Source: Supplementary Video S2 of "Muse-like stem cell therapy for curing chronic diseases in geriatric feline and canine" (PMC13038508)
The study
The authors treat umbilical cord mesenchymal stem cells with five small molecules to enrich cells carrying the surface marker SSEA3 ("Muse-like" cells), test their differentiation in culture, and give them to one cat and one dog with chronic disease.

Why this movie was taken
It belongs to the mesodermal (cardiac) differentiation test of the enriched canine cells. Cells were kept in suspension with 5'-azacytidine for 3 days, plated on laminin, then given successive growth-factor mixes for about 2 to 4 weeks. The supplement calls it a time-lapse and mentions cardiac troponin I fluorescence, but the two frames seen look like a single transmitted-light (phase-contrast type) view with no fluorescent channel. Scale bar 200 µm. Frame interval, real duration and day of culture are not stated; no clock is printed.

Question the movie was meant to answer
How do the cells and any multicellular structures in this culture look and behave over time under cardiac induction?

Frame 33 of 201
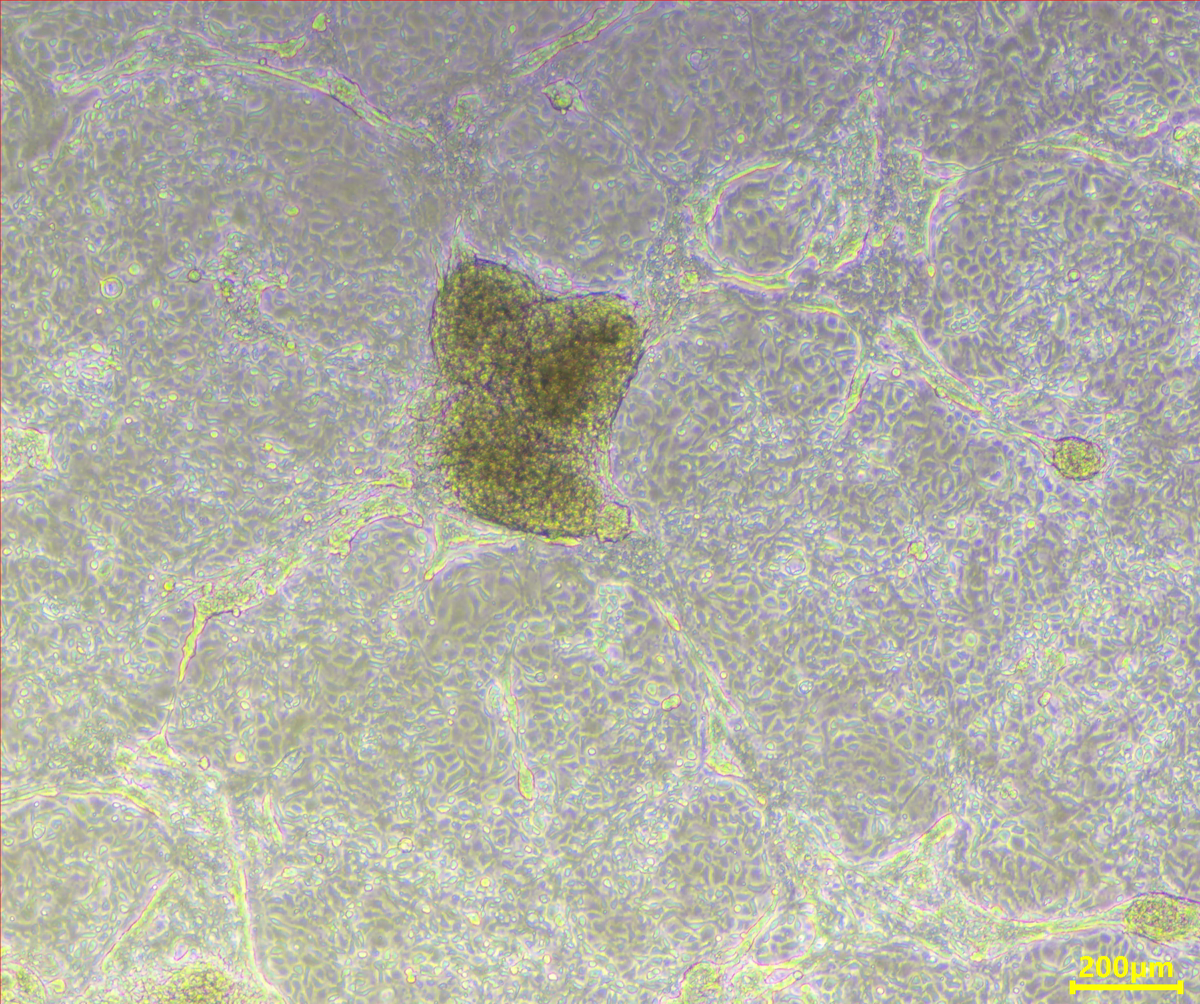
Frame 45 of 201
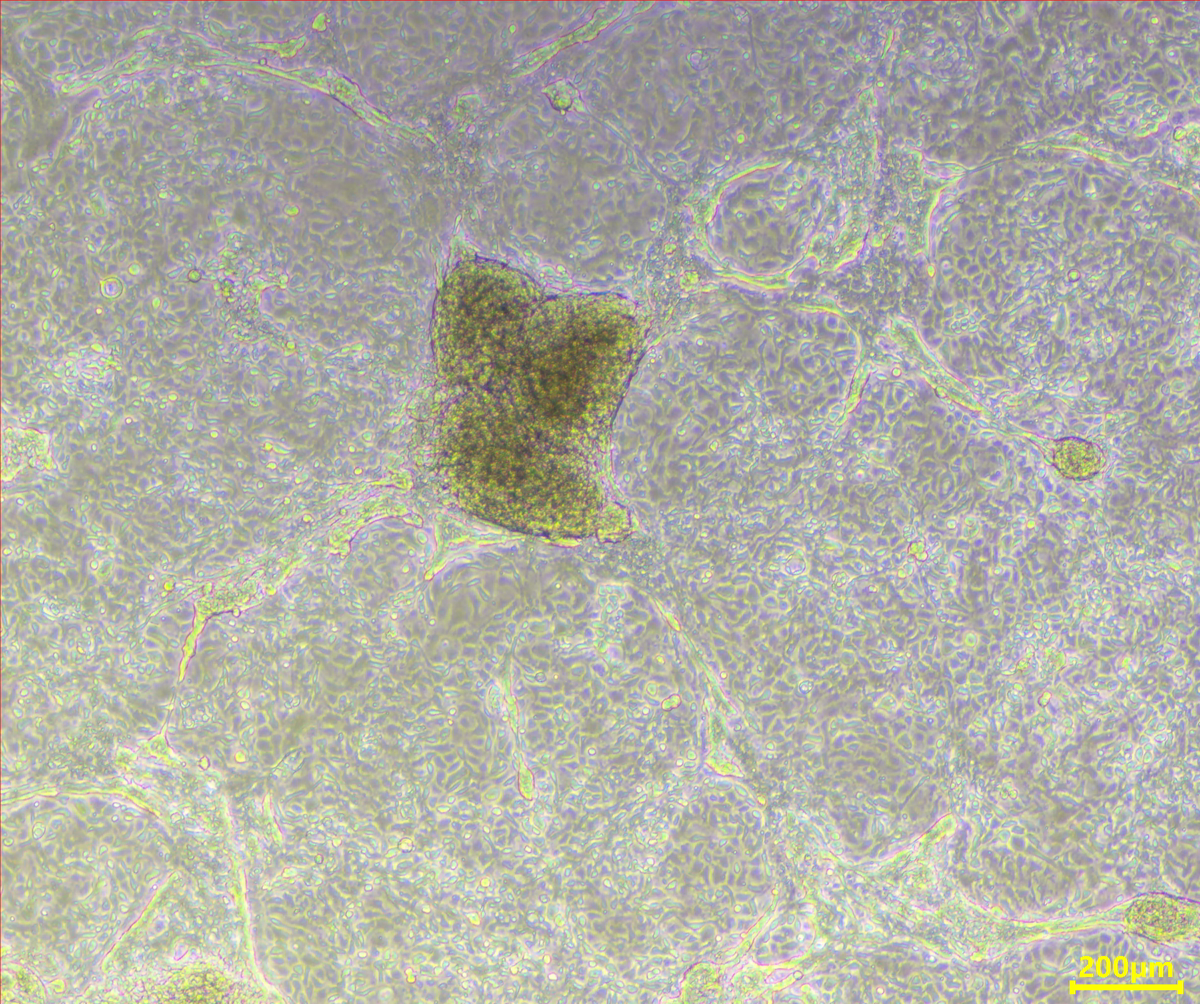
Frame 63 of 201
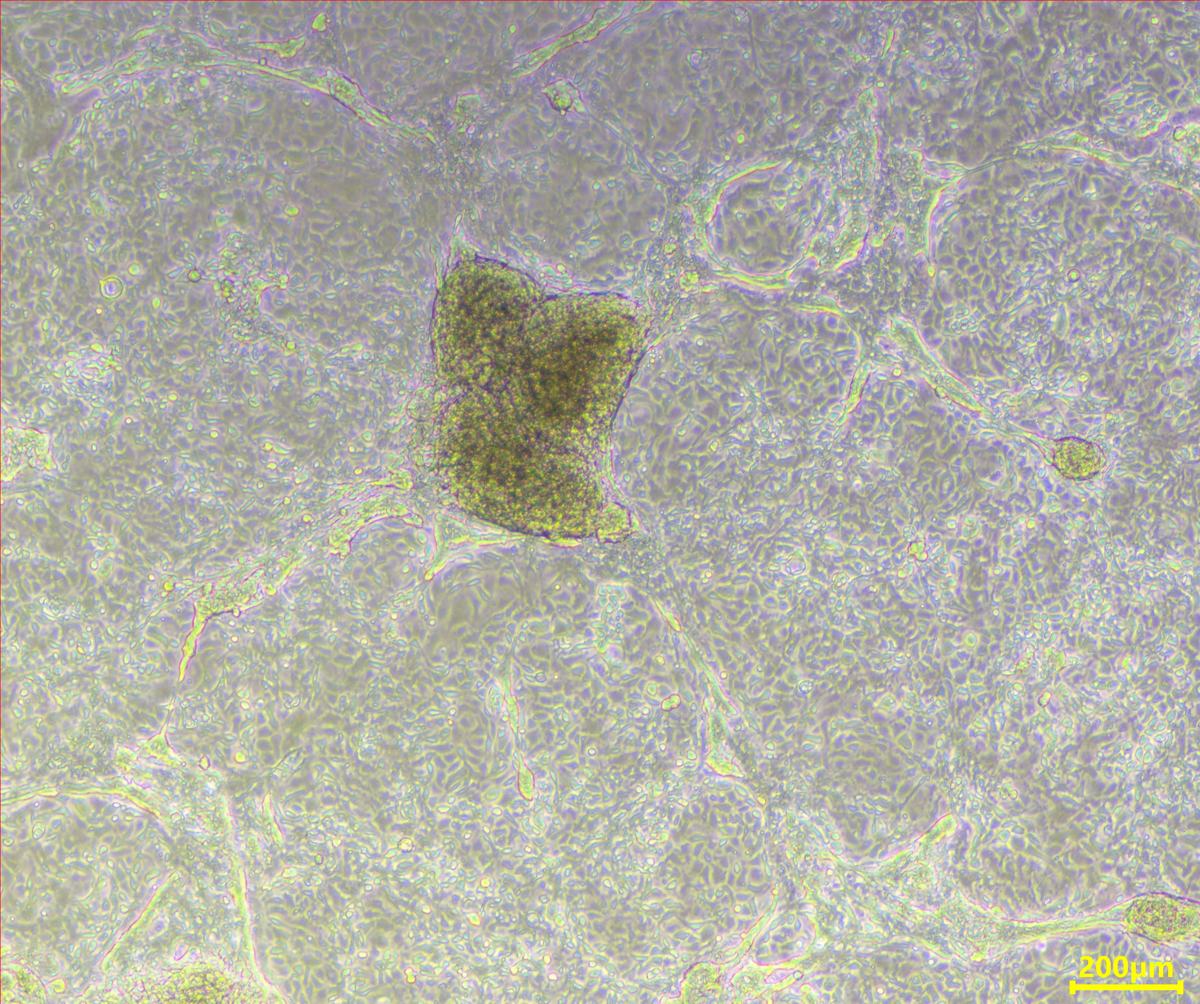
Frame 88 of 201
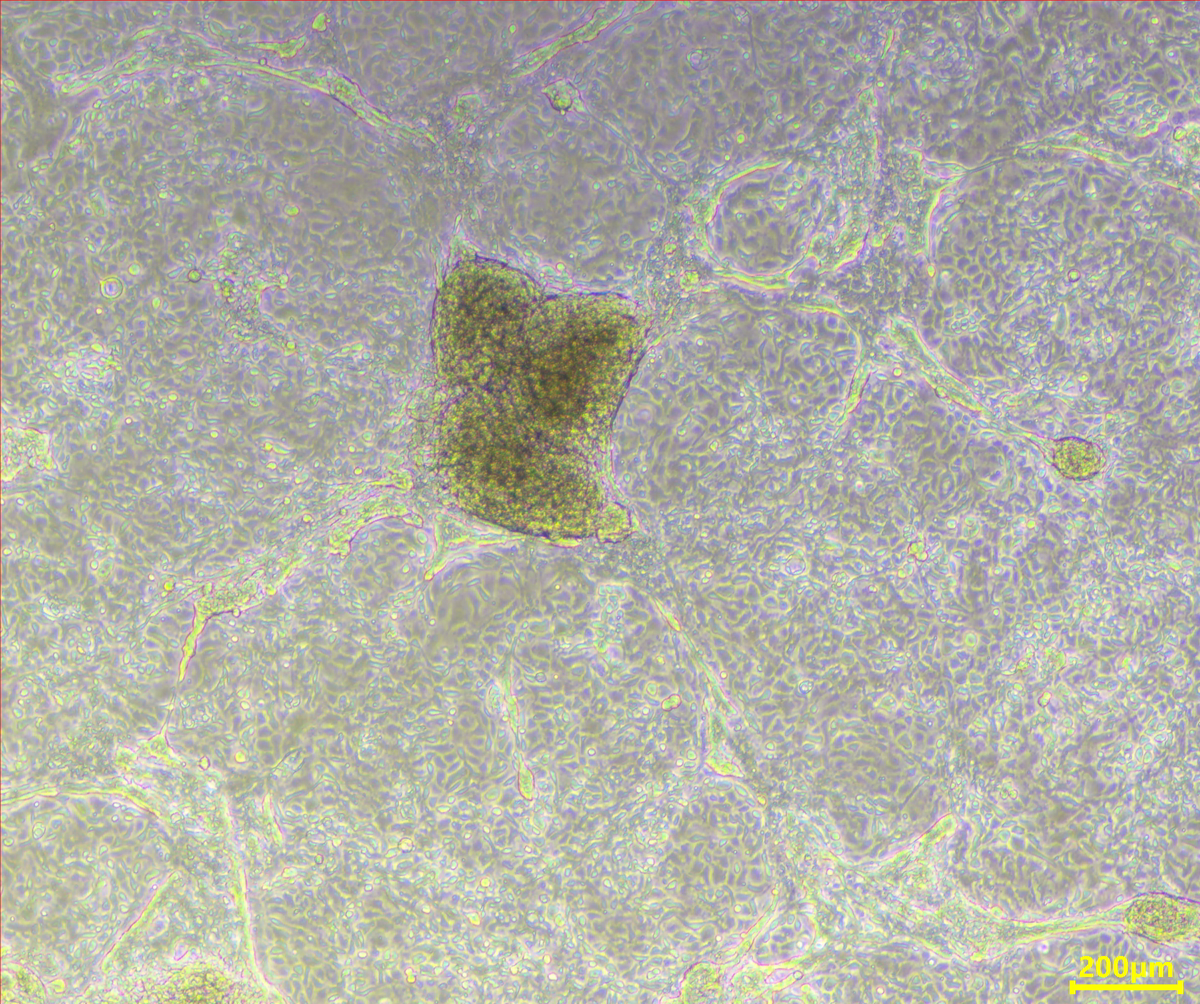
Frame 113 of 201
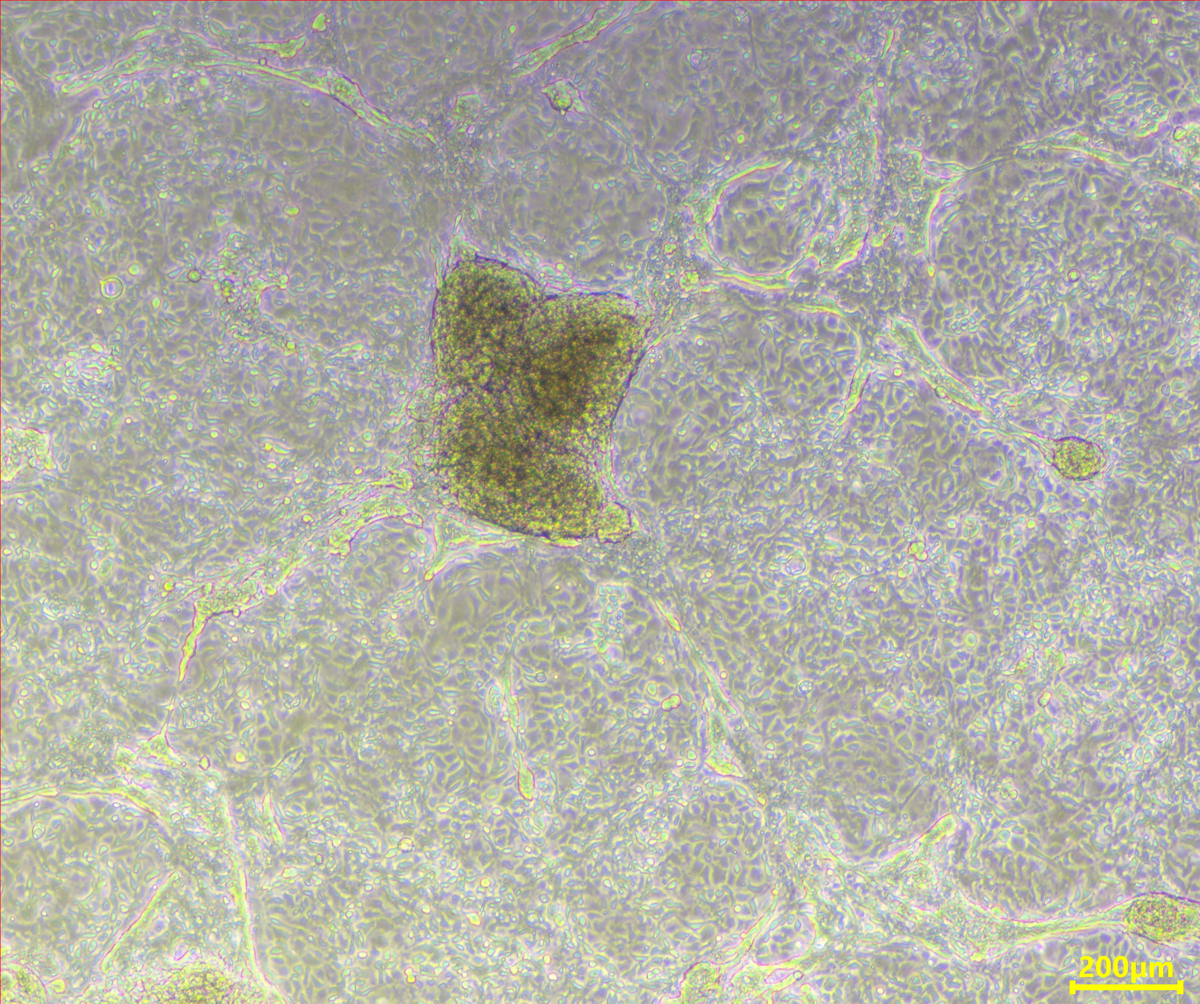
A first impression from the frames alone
Cord response follows two spindle beats, is absent after the third, and never clearly captures the large mass alone. Seen: the cord twitches about 3-4 frames after the spindle in the first two beats (near 30 and 105), not visibly after the third. At 105 the large mass stays still. Inference: intermittent conduction along the cord and exit block where a thin strand meets a large quiet mass (source-sink mismatch); a passive tug could mimic the cord response, although its lag and its absence in the third beat fit that less well.

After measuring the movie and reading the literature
Beat skips a strand, never reaches big clump
In a dish of heart-like dog cells, a thin strand between a small and a large beating clump twitched just after two of the small clump's three equal beats and missed the third, and the one time this could be tested fairly its twitch did not set off the large clump.

First, what could not be tested. The movie shows motion, not electricity, and holds three spindle beats in one field. Conduction, exit block and source-sink mismatch are inferences, and the strand-mass junction is too noisy to follow.

Several clumps in this dish beat on different schedules: the small spindle at 27.8, 101.5 and 166.0, the large mass at 32.5 and 132.2, a lower-left clump at 27.0 and 128.4. Fig. 2D shows the same four-lobed mass, so this is the dog culture.

The reader's cord has two parts. The web beside the spindle moves in 3 of 3 spindle beats, equally and without lag, which speaks against the finding as worded. The strand beyond it twitches after 2 of 3, with lags of 1.8 and 3.6 frames. Each of those twitches is found with a template made from the other (0/250 controls as large), and the third beat gives -0.04. A copied twitch placed in that window is recovered in full, and the real signal there is below about 20% of a full one. The miss is real.

A tug from the spindle does not explain it: the spindle moved 0.42, 0.40 and 0.41 px and the web equally in all three beats, while the strand responded in two. Intermittent propagation fits better, though with three beats a strand keeping its own time is possible.

At the second beat the strand twitched and the mass did not move, to within 1% of its normal beat. That is the only fair test, 0 of 1. In the first beat the mass did follow, but the lower-left clump had fired and precedes the mass in 2 of 2 beats. Exit block is plausible; so is no connection at all.

The strand also moved at 132, with the mass. I first read this as active. A two-part fit now assigns it 0.30 strand twitch and 0.72 mass, while the first beat assigns the mass almost nothing (-0.05). It stays unresolved, which lowers the case for one-way block.

In the cat movie the 8 clearly beating regions fire in 2 of 2 cycles with staggered onsets, and 3 weaker ones repeat their pattern. Failure was not seen there.

The paper reports no timing. The nearest opened paper, PMC3123623, already shows delayed and intermittently lost synchrony across fibroblast bridges, and block at a large sink is textbook. What remains new is this setting, seen once.

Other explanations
1. Passive tug from the spindle (4%): equal pull in 3 of 3, response in 2 of 3, lag.
2. The 132 motion is largely a pull from the mass (about 45%). For: simultaneous; its time course is fitted best by 0.30 strand twitch plus 0.72 mass (R2 0.93), against 0.86 for strand alone and 0.74 for mass alone; motion pattern matches beat 2 only partly (0.34-0.38 mid, 0.61 blob; 0.20 upper). Against: in beat 1, with an equal mass beat, the mass term is -0.05. Unresolved, so the 132 event is not counted as a strand beat.
3. Strand with its own rhythm, timing by coincidence (about 20%). For: three twitches, variable lag. Against: 3 of 3 strand motions lie within 4 frames of a neighbour's beat (chance 0.2%, post hoc), though one of them may be a pull.
4. Strand not recovered at beat 3 (10%): it last moved 33 frames earlier, against 75 before beat 2; but it moved at 132 only 27 frames after the previous twitch, if that was active.
5. A small strand twitch at 160 made it refractory: rejected; 18/250 controls as large, near zero in green and blue, and it does not pass the scan.
6. Mass refractory at beat 2 (5-10%): about 70 frames since its last beat; its only observed interval is 100 frames.
7. No strand-mass connection at all (about 30%): explains the still mass without exit block.

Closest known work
Nearest, opened: PMC3123623: cardiomyocyte networks joined by fibroblasts synchronise with delay and sometimes lose and regain synchrony. Same: delayed, intermittent coupling of beating units. Differs: chip-built, electrically recorded, no large aggregate.
PMC4217357 (opened): review; a tiny strand may fail to excite a large resting area, and fibroblast inserts delay conduction. Same: the proposed mechanism. Differs: no aggregate culture.
PMC6864514 (opened): pacemaker spheroids against a myocyte sheet, with a low share of beats driven by the source in one design. Same: small source, large sink. Differs: rat cells, calcium imaging.
PMC4585316 and PMC10891142: found, not opened.
What is left as new: only the setting, a self-organised dog cell culture, seen once. My searches returned no paper on it.

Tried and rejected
Whole-cord template answered in 3 of 3 beats and seemed to refute the finding until the cord was split. Refractoriness from a bump at frame 160 failed its controls. My earlier claim that the 132 motion is mainly active was weakened by the two-part fit and is withdrawn. Templates from 132-137 carry the field jump and were not used for scoring. The first mass reading at beat 2 took its peak at the window's start; a check replaces it. No conduction speed: real frame rate unknown.

